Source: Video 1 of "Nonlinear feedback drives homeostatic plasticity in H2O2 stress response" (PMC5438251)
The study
The authors grow budding yeast (S. cerevisiae) in a microfluidic device that constantly renews the medium, so the external H2O2 level is controlled over time, and follow single dividing cells to test how they respond to different temporal patterns of H2O2.

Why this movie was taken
It is part of the basic description of sudden step exposures. Cells in a trapping cavity get H2O2-free medium, then medium with 0.4 mM H2O2 from t = 300 min onward. Left: phase contrast, no fluorescence shown; the clock is printed in minutes (0 to 747 min, one image every 3 min). Scale bar 5 µm. Right: a graph drawn as the movie runs, with mean growth rate per cell (blue, µm3/min; volume increase averaged over budded cells, volume estimated from cell outlines) and H2O2 concentration (red, mM). The blue shading is probably the standard error. The exact strain is not stated for this movie.

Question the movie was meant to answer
Does a sudden, sustained step of H2O2 affect the growth of dividing yeast cells, and if so, how does growth behave over time?

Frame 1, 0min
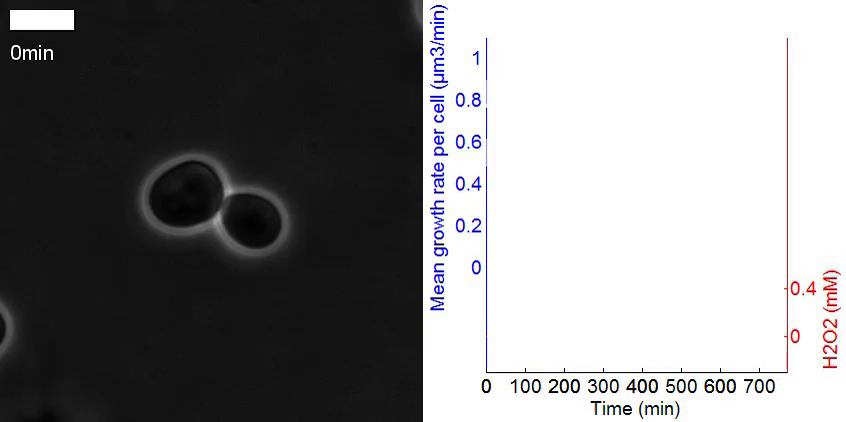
The system is a small lineage of budding yeast, in which each cell grows mainly by building a bud. From other work, actin cables carry secretory vesicles into the bud, where new membrane and wall are added while turgor pressure expands it. The nucleus then divides across the neck, and septation frees a daughter. Volume growth therefore reads out biosynthesis as a whole.

H2O2 will test that process from inside, since it crosses the plasma membrane and oxidises protein thiols and other targets. Yeast normally counters it with peroxiredoxins such as Tsa1, catalase and glutathione, drawing largely on NADPH, and the transcription factor Yap1 raises this capacity when peroxide is sensed. Because flow keeps renewing the medium, the cells cannot detoxify their surroundings as a dense culture would; they must hold internal peroxide down against a constant influx from 300 min.

For now the cells are unstressed, in H2O2-free medium. A mother about 6 µm long is joined to a somewhat smaller partner at a narrow neck, so this is either a large-budded cell late in its cycle or a pair that has just divided; phase contrast cannot show whether the septum is complete. Both have smooth, intact outlines. No growth rate is plotted yet, so the pre-stress baseline is still to come.

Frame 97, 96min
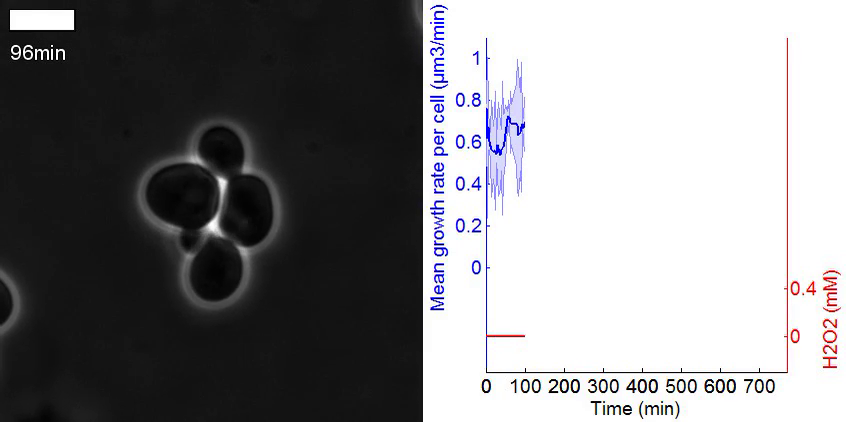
The unstressed lineage is cycling quickly, and most of its visible growth goes into buds. The first bud is already emerging beside the old junction by about 12–15 min and approaches its neighbours' size by 81 min. A second appears across that junction by about 40 min. This settles the earlier doubt: the starting pair had probably just divided.

The first bud belongs to the larger mother, whose lower end it stays joined to, and the second probably to her smaller partner, which visibly enlarged beforehand. In other work, daughters stay longer in G1, growing until Cln3 and dilution of the inhibitor Whi5 let them pass Start. A third bud shows between the mother and the first bud by about 87 min and is still tiny at 96 min; if it is hers, her cycle takes about 75 min. Budding next to earlier division sites suggests the axial pattern of haploids (PMC10617600).

Mean growth runs at about 0.55–0.7 µm³/min with H2O2 at zero. With so few cells, the dip and recovery probably reflect bud stage.

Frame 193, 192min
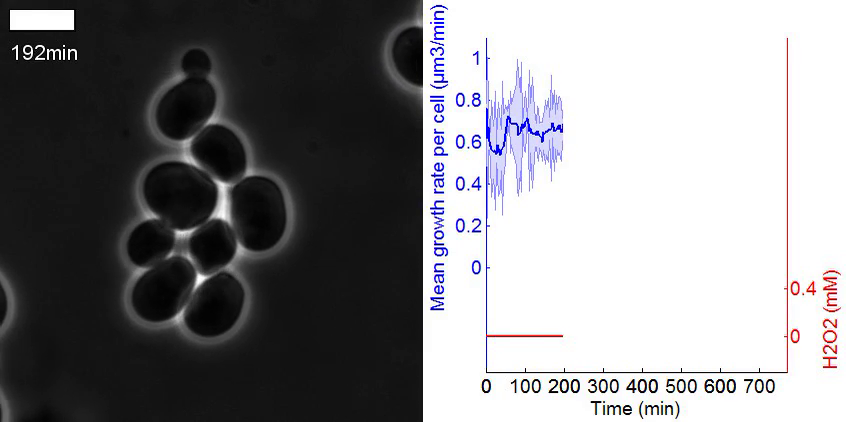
The unstressed lineage keeps proliferating, going from five cells and buds to nine, while growth per budded cell settles near 0.65 µm³/min. The third bud swells to nearly full size. A fourth appears among the established cells by about 108 min, and a fifth by about 117 min where the second bud had been joined to the mother's partner. By about 165 min another bud lies where the mother meets her earlier bud. If she made it, she has again cycled in about 75–80 min.

By 177 min the cell that began as the second bud is itself budding, so this daughter has passed Start. It buds from its outward end, but that is its old attachment: the pointed end that joined it to the partner swings outward from about 105 to 160 min, and the new bud emerges there. This supports the axial, haploid pattern, as does the partner's reuse of the same site.

The narrower shading fits averaging over more budded cells at different stages. Steady mean growth as numbers rise suggests crowding and nutrients are not yet limiting, giving a usable pre-H2O2 baseline.

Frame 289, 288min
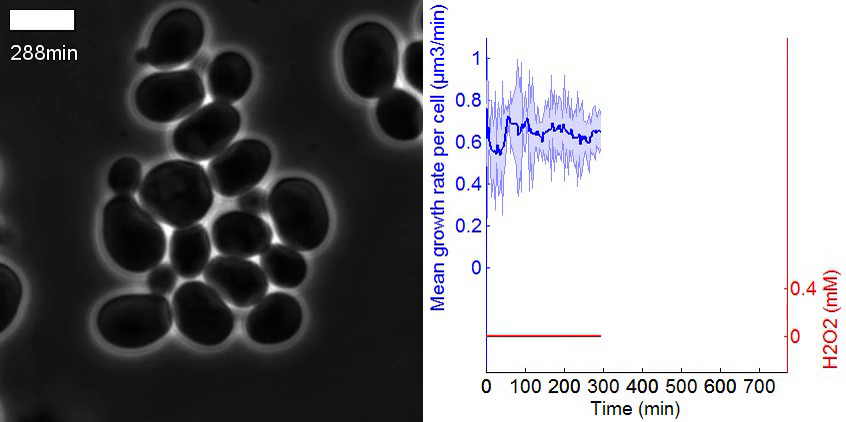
The unstressed lineage has about doubled again, from nine cells and buds to roughly nineteen in 96 minutes, a doubling time near 90 minutes. Mean growth per budded cell stays around 0.6–0.65 µm³/min. Because that rate holds while cell number rises, total biosynthesis is expanding nearly exponentially, with no sign that crowding or nutrients limit it.

Budding comes in loose waves: several buds emerge around 207 min and swell, then another set of small buds is present by 288 min. That spacing fits the earlier 75–80 minute estimate, although tight packing hides most parents. The outermost daughter, a tiny bud at 177 min, now carries a bud of its own. Its roughly 110 minutes include growth as a bud plus, probably, the longer G1 of a newborn daughter.

The slight dip near 250 min and its recovery are within the spread between cells. Peroxide is still zero, so the step will meet actively growing cells at mixed bud stages, probably without induced Yap1 defences.

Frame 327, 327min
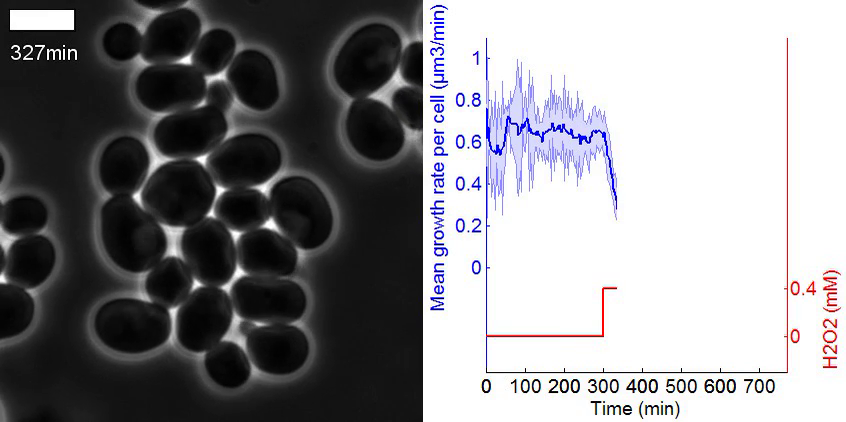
The peroxide step is rapidly slowing biosynthesis across the lineage. Mean growth begins falling as H2O2 reaches 0.4 mM at 300 min, and drops from about 0.64 to 0.3 µm³/min by about 330 min. The whole spread falls together, suggesting most budded cells are affected, not just a few failing.

Peroxide influx is probably outrunning scavenging. In other work, H2O2 represses translation, partly through the eIF2 kinase Gcn2 (PMC8276805), and inactivates the glycolytic enzyme GAPDH, diverting carbon toward NADPH production (PMC2373902, PMC3019127). Yap1 enters the nucleus within minutes, but its target enzymes take longer to accumulate.

Growth has slowed, not stopped, and bud growth brakes over about 20 minutes rather than at once. The large outer cell's bud goes from about 9 to 19 µm³ between 288 and 303 min, still reaches nearly 29 µm³ by about 320 min, and then hardly enlarges; one at the lower edge keeps growing. Small new buds emerge between the upper cells and on a lower cell by 321–327 min, probably from cells already past Start. Cells stay intact, without visible lysis. The large outer cell's vacuole becomes conspicuous as a pale compartment, possibly a stress response, though paler regions existed in other cells before the step.

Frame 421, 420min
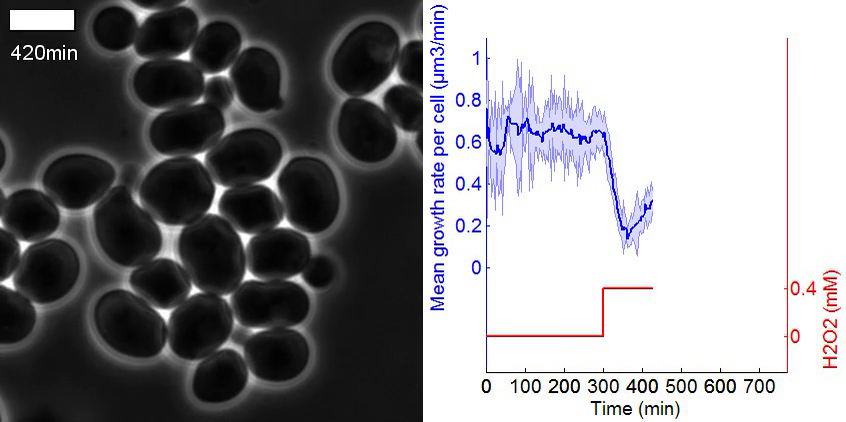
The lineage is starting to adapt: biosynthesis bottoms out about an hour after the step, then partly recovers while external H2O2 stays at 0.4 mM. Mean growth falls to about 0.15 µm³/min near 360 min and reaches about 0.31, half its baseline, by 420 min. Since the medium is constantly renewed, the change most likely lies inside the cells. Yap1 targets such as thioredoxin, catalase and Srx1, which reactivates hyperoxidised Tsa1, have probably accumulated enough to lower internal peroxide, freeing translation and glycolysis.

Cells vary. Three buds that emerged within about half an hour of the step, the upper cell's nub, one between the upper cells and one on a lower cell, hardly enlarge up to 420 min, whereas a bud of similar age on the outer flank keeps growing. Young buds thus seem especially prone to stall. Division can still finish: the large outer cell's bud swings away at about 336–340 min, probably after septation. Several established cells enlarge, but few new buds appear, so budding lags. No cells visibly lyse, though shifts in which budded cells are averaged could contribute.

The outer cell's pale vacuole fades by 357 min under continuing peroxide, weakening my suggestion that it was a stress response.

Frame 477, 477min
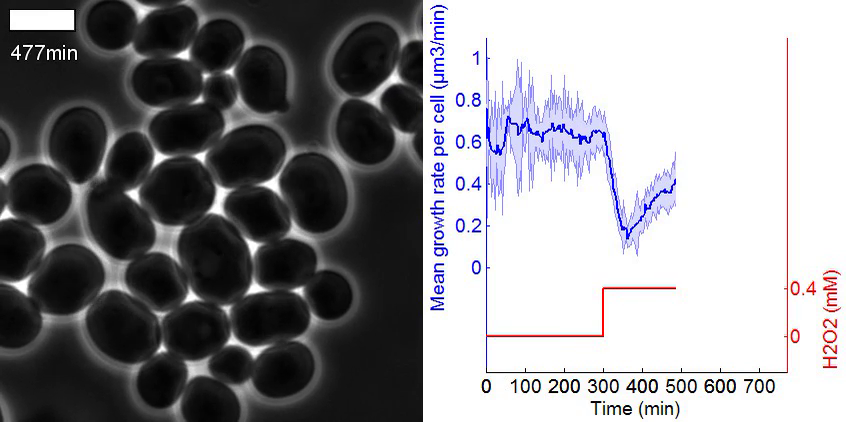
Adaptation now extends to the budding cycle, with recovered biosynthesis again being spent on daughters while H2O2 stays at 0.4 mM. The elongated cell's bud, barely visible at 420 min, swells to a near-daughter-sized cell by 477 min. A new bud appears on the lowest cell by about 435 min and reaches nearly 4 µm across within roughly 40 min, so its parent has probably passed Start under peroxide. This fits restored protein synthesis letting G1 cyclins such as Cln3 accumulate. Stalled buds also restart: the one on the neighbouring lower cell, unchanged since about 330 min, begins swelling at about 430–435 min and is over 3 µm across by 477 min, showing that its arrest was reversible.

Mean growth rises to about 0.42 µm³/min, two-thirds of baseline, after pausing near 0.37 from about 447 to 468 min. The slower climb may mean that scavenging is approaching a balance with influx, at a cost in NADPH and protein, though bud stage could also shape it.

Recovery remains uneven. The upper cell's nub has hardly grown since it appeared, so it is either still stalled or permanently arrested, whereas the right outer bud has grown several-fold in volume. No lysis is visible.

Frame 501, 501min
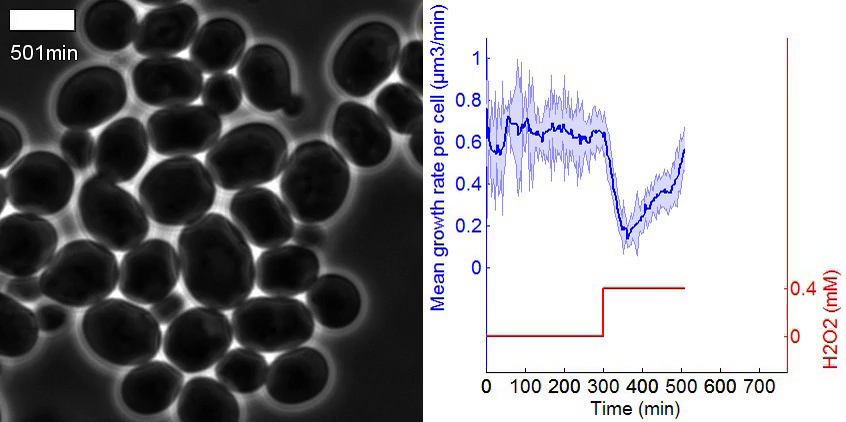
The lineage is now adapting faster, and many cells are budding almost together while H2O2 stays at 0.4 mM. Mean growth climbs from about 0.42 to 0.56 µm³/min, nearly 90% of baseline. This acceleration weakens my suggestion that scavenging was nearing a limiting balance with influx. Induced peroxiredoxin and thioredoxin activity has probably lowered internal peroxide enough for translation and glycolysis to run near normal.

A bud appears between the upper-left cell and the elongated cell at about 483 min and is a distinct small bud by 501 min. About four more emerge by 501 min, two at the lower left, already visible by about 492 min, one between the lower cells and one beside the large right-hand cell, though their parents are mostly hidden. This clustering suggests that cells delayed in G1 reached Start together as protein synthesis returned.

The remaining stalled buds restart too. The upper cell's nub enlarges into a clear bud and the one between the upper cells swells, so both were paused, like the lower cell's bud before them, rather than permanently arrested.

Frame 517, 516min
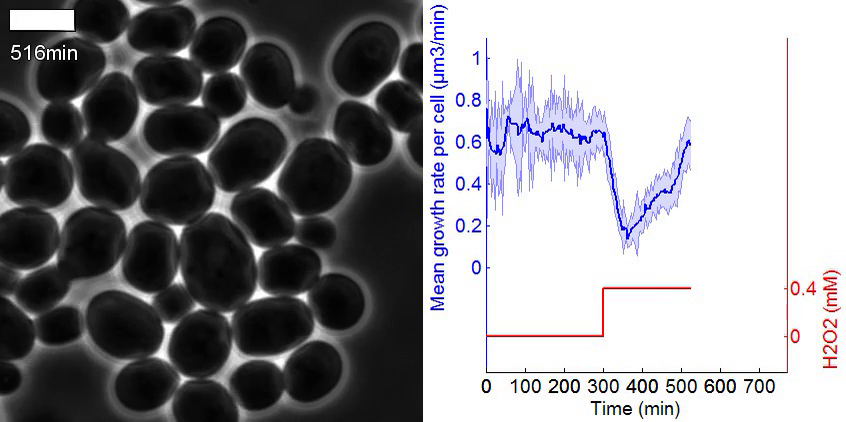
The lineage's biosynthesis has returned almost to its unstressed level: mean growth per budded cell climbs to about 0.6 µm³/min by 507 min, then levels off while H2O2 stays at 0.4 mM. The spread now overlaps the baseline of 0.6–0.65. Levelling off near the old rate, after such a steep climb, suggests that peroxide no longer limits growth much and that nutrients and ribosomes probably set the ceiling again, though 10 minutes is short for calling it steady.

Most of the visible growth goes into the synchronous buds: those beside the upper-left cell, at the lower left and on the right-hand flank all enlarge clearly, and the upper cell's once-stalled nub keeps swelling. Expansion probably drives the repacking between 513 and 516 min, when crowded left-hand cells shift. That exposes the neck joining one lower-left bud to the large cell above it, identifying its parent. The elongated cell and its near-full-sized daughter shift while still joined, so they have not yet separated.

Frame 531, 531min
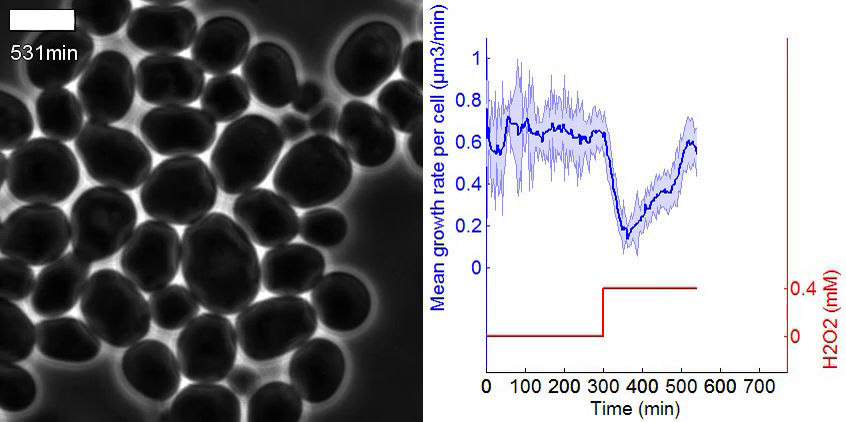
The lineage keeps initiating new cycles under 0.4 mM H2O2, although the rise in growth per budded cell has ended. Three more small buds become visible by 525–531 min, two in the gap beside the upper cell's bud and one among the lower cells. The pair's parents are probably the neighbouring oval and right-flank cells, but their necks are unclear. Further cells have therefore passed Start, extending the wave of budding.

Existing buds also enlarge: the right-flank bud and both lower-left buds grow clearly, and one of the latter remains joined to its large parent by the neck.

Mean growth slips from about 0.6 to 0.55 µm³/min, well within the spread. Partial synchrony could explain this, because a newly budded cell enters the average with little bud surface yet expanding. Renewed peroxide inhibition is possible but less likely while buds keep emerging. Even so, the levelling off I described was not yet a steady state.

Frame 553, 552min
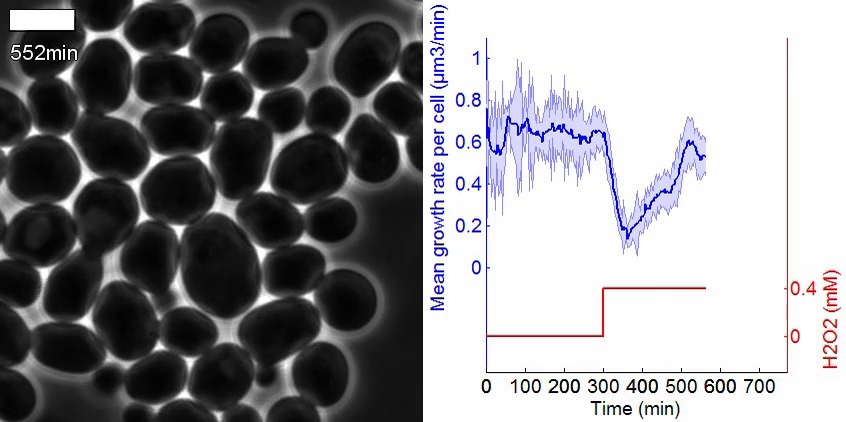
The lineage keeps growing and initiating cycles under 0.4 mM H2O2, now at roughly 80–85% of its unstressed rate. Mean growth dips to about 0.51 µm³/min near 543 min, then steadies around 0.53. That halt makes a second collapse of peroxide defences less likely. It fits either shifting bud stages, or a slightly lower ceiling because cells keep paying for scavenging in NADPH and protein; the curve cannot yet separate these.

The youngest buds show ample growth capacity: the two in the gap near the upper cell go from about 2 to 3.5 µm across, roughly a fivefold volume gain. The upper cell's once-stalled bud swells more slowly and turns with its parent, confirming attachment, so recovery still differs between cells.

New buds appear at the lower-left edge by 537 min and, by about 549 min, under a central cell and beside the large right-flank cell. One lower-left bud enlarges while still joined to its parent, so that pair has not separated.

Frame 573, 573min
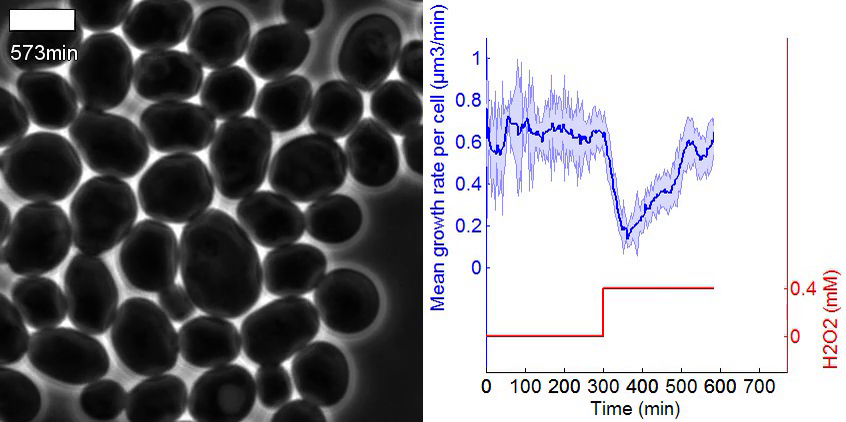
The lineage's biosynthesis climbs back to its unstressed range under 0.4 mM H2O2, with mean growth rising from about 0.53 to 0.61 µm³/min. The rebound favours shifting bud stage as the cause of the earlier dip, and weakens my alternative of a lasting lower ceiling imposed by scavenging costs. The buds that were newest at the dip are now in rapid expansion: the one beside the large right-flank cell gains several-fold in volume, the lower-left edge bud roughly triples, and the central cell's bud swells into a tight gap, visibly attached to its parent.

The lower-left pair also seems to be completing division. Its broad, funnel-like neck pinches in after 561 min, and by 573 min two distinct outlines meet at a narrow contact. That suggests cytokinesis and septation, although phase contrast cannot show whether the septum is complete. This bud was first visible around 492 min, so its budded phase lasted roughly 80 minutes, indicating that mitosis as well as growth is proceeding under peroxide.

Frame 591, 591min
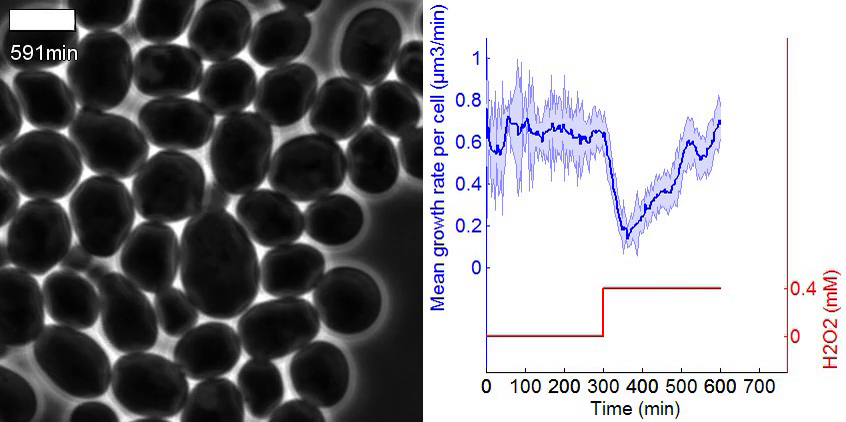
The lineage's biosynthesis has fully returned to its unstressed level and may briefly exceed it. Mean growth per budded cell rises from about 0.61 to 0.70 µm³/min while H2O2 stays at 0.4 mM. The spread still covers the 0.6–0.65 baseline, so this is not clear evidence of faster-than-normal growth. Partly synchronous buds in their fast expansion phase probably lift the average, and mothers that enlarged while delayed may supply more biosynthetic capacity. The central cell's bud fits this, roughly doubling in volume and rounding out after neighbouring cells shift apart near 579 min.

The largest central cell finally seems to start a cycle of its own. It was itself a bud before the step and has since enlarged without budding, from roughly 50 µm³ at 350 min to 150 µm³, so its growth recovered long before it passed Start. It shows a small tip at its upper end by 579 min, probably a bud, with a faint outgrowth there by 585 min. Another faint outgrowth, probably one or two buds, appears among the left-hand cells by 585 min and enlarges by 591 min, its parentage still unclear. Their faintness probably means they are thin or grow out of the focal plane.

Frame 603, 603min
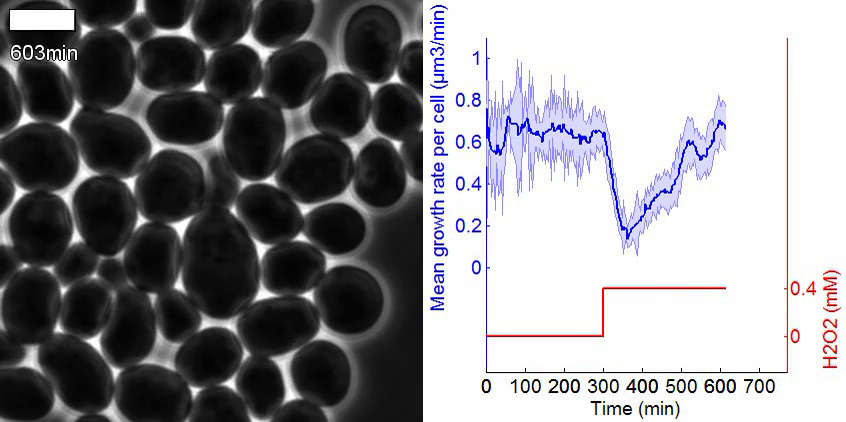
The lineage is holding its recovered growth rate and spending it on a fresh round of buds while H2O2 stays at 0.4 mM. Mean growth stops climbing at about 0.70 µm³/min and eases to roughly 0.67. It remains within the unstressed range, so this small slip is no sign of renewed inhibition. Internal peroxide is probably held low enough that bud stage again shapes the average.

The largest central cell's outgrowth is now clearly a bud. It grows from a faint stub to an elongated body about 4 µm long, squeezed between the rounded cell and the oval cell above and continuous with the parent's narrowed tip. The left-hand outgrowth resolves into two separate small buds, settling the earlier doubt about number, though not their parents. Another small bud is visible among the upper-left cells by 603 min. Several cells thus seem to have passed Start at similar times. Partial synchrony left by the stress could explain this, but the lineage already budded in loose waves before the step. No lysis is visible.

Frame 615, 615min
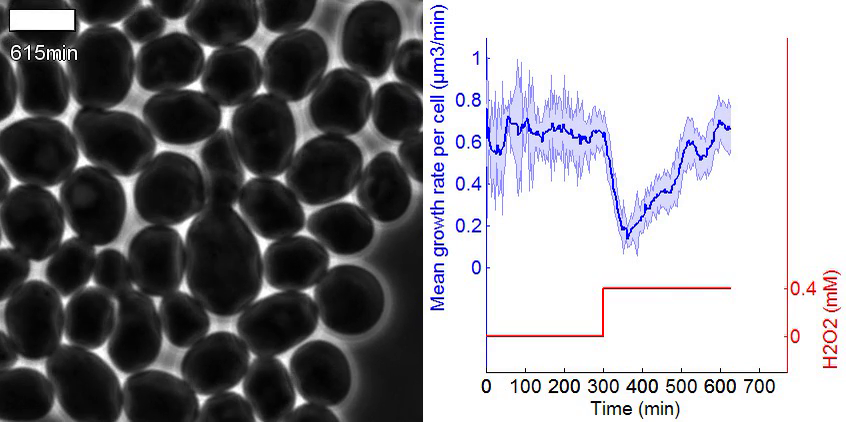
The lineage is sustaining unstressed-level biosynthesis under 0.4 mM H2O2: mean growth per budded cell holds near 0.67 µm³/min, with the spread still covering the old baseline. Five hours after the step, scavenging is probably keeping pace with peroxide influx well enough that growth is directed into the new wave of buds.

The smaller left-hand bud grows fastest, roughly tripling in volume and lengthening. A continuous narrow neck now links it to the tapered cell below, probably its parent; the larger bud beside it gains less and touches the narrowed tip of the cell above, its probable parent. These two cells are the pair that separated near 573 min, so mother and daughter both seem to have budded again near their old junction within about 15 minutes. The daughter was already large, which would explain so short a G1. The largest central cell's bud extends from about 4 to nearly 6 µm while staying narrow. Squeezing by its neighbours probably shapes it, though prolonged tip-directed secretion could contribute. The upper-left bud swells too.

Bud expansion probably drives the neighbouring cells apart. One left-hand cell shows a clearer pale vacuole, but this single change, possibly one of focus, is not evidence of renewed stress.

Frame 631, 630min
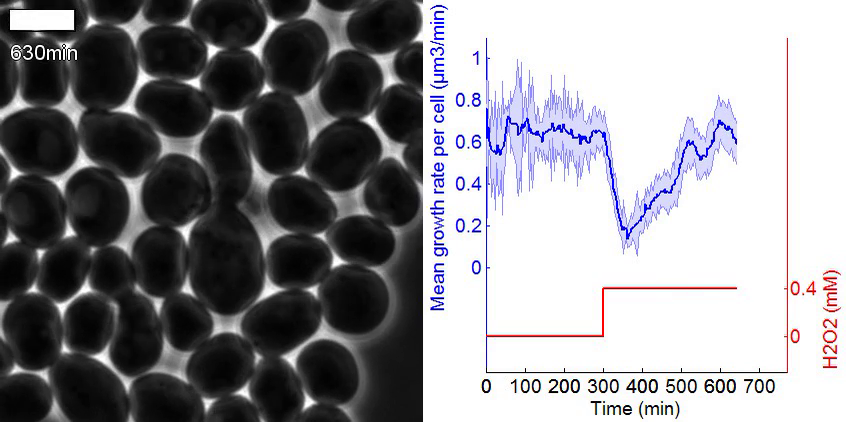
The lineage still grows within its unstressed range under 0.4 mM H2O2, although mean growth per budded cell slips from about 0.67 to 0.60 µm³/min. Peroxide is unchanged and buds keep enlarging, so a shift in bud stage is more likely than renewed inhibition. The two recent growth peaks, near 515 and 597 min, are about 80 minutes apart, close to the unstressed budding interval. That fits partly synchronous cycles, but two peaks are weak proof.

The largest central cell's bud gains well over half its volume, widening from about 3 to nearly 4 µm once its neighbours move apart by 621 min. This supports squeezing as the main reason it stayed narrow, and a distinct neck now separates it from its parent. A faint outgrowth appears beside that neck by 627 min and is clearer at 630 min, probably a new bud, with its parent unclear. Toward the outer edge, a tapered cell swings around while its narrow end stays against an oval neighbour, suggesting attachment or adhesion there.

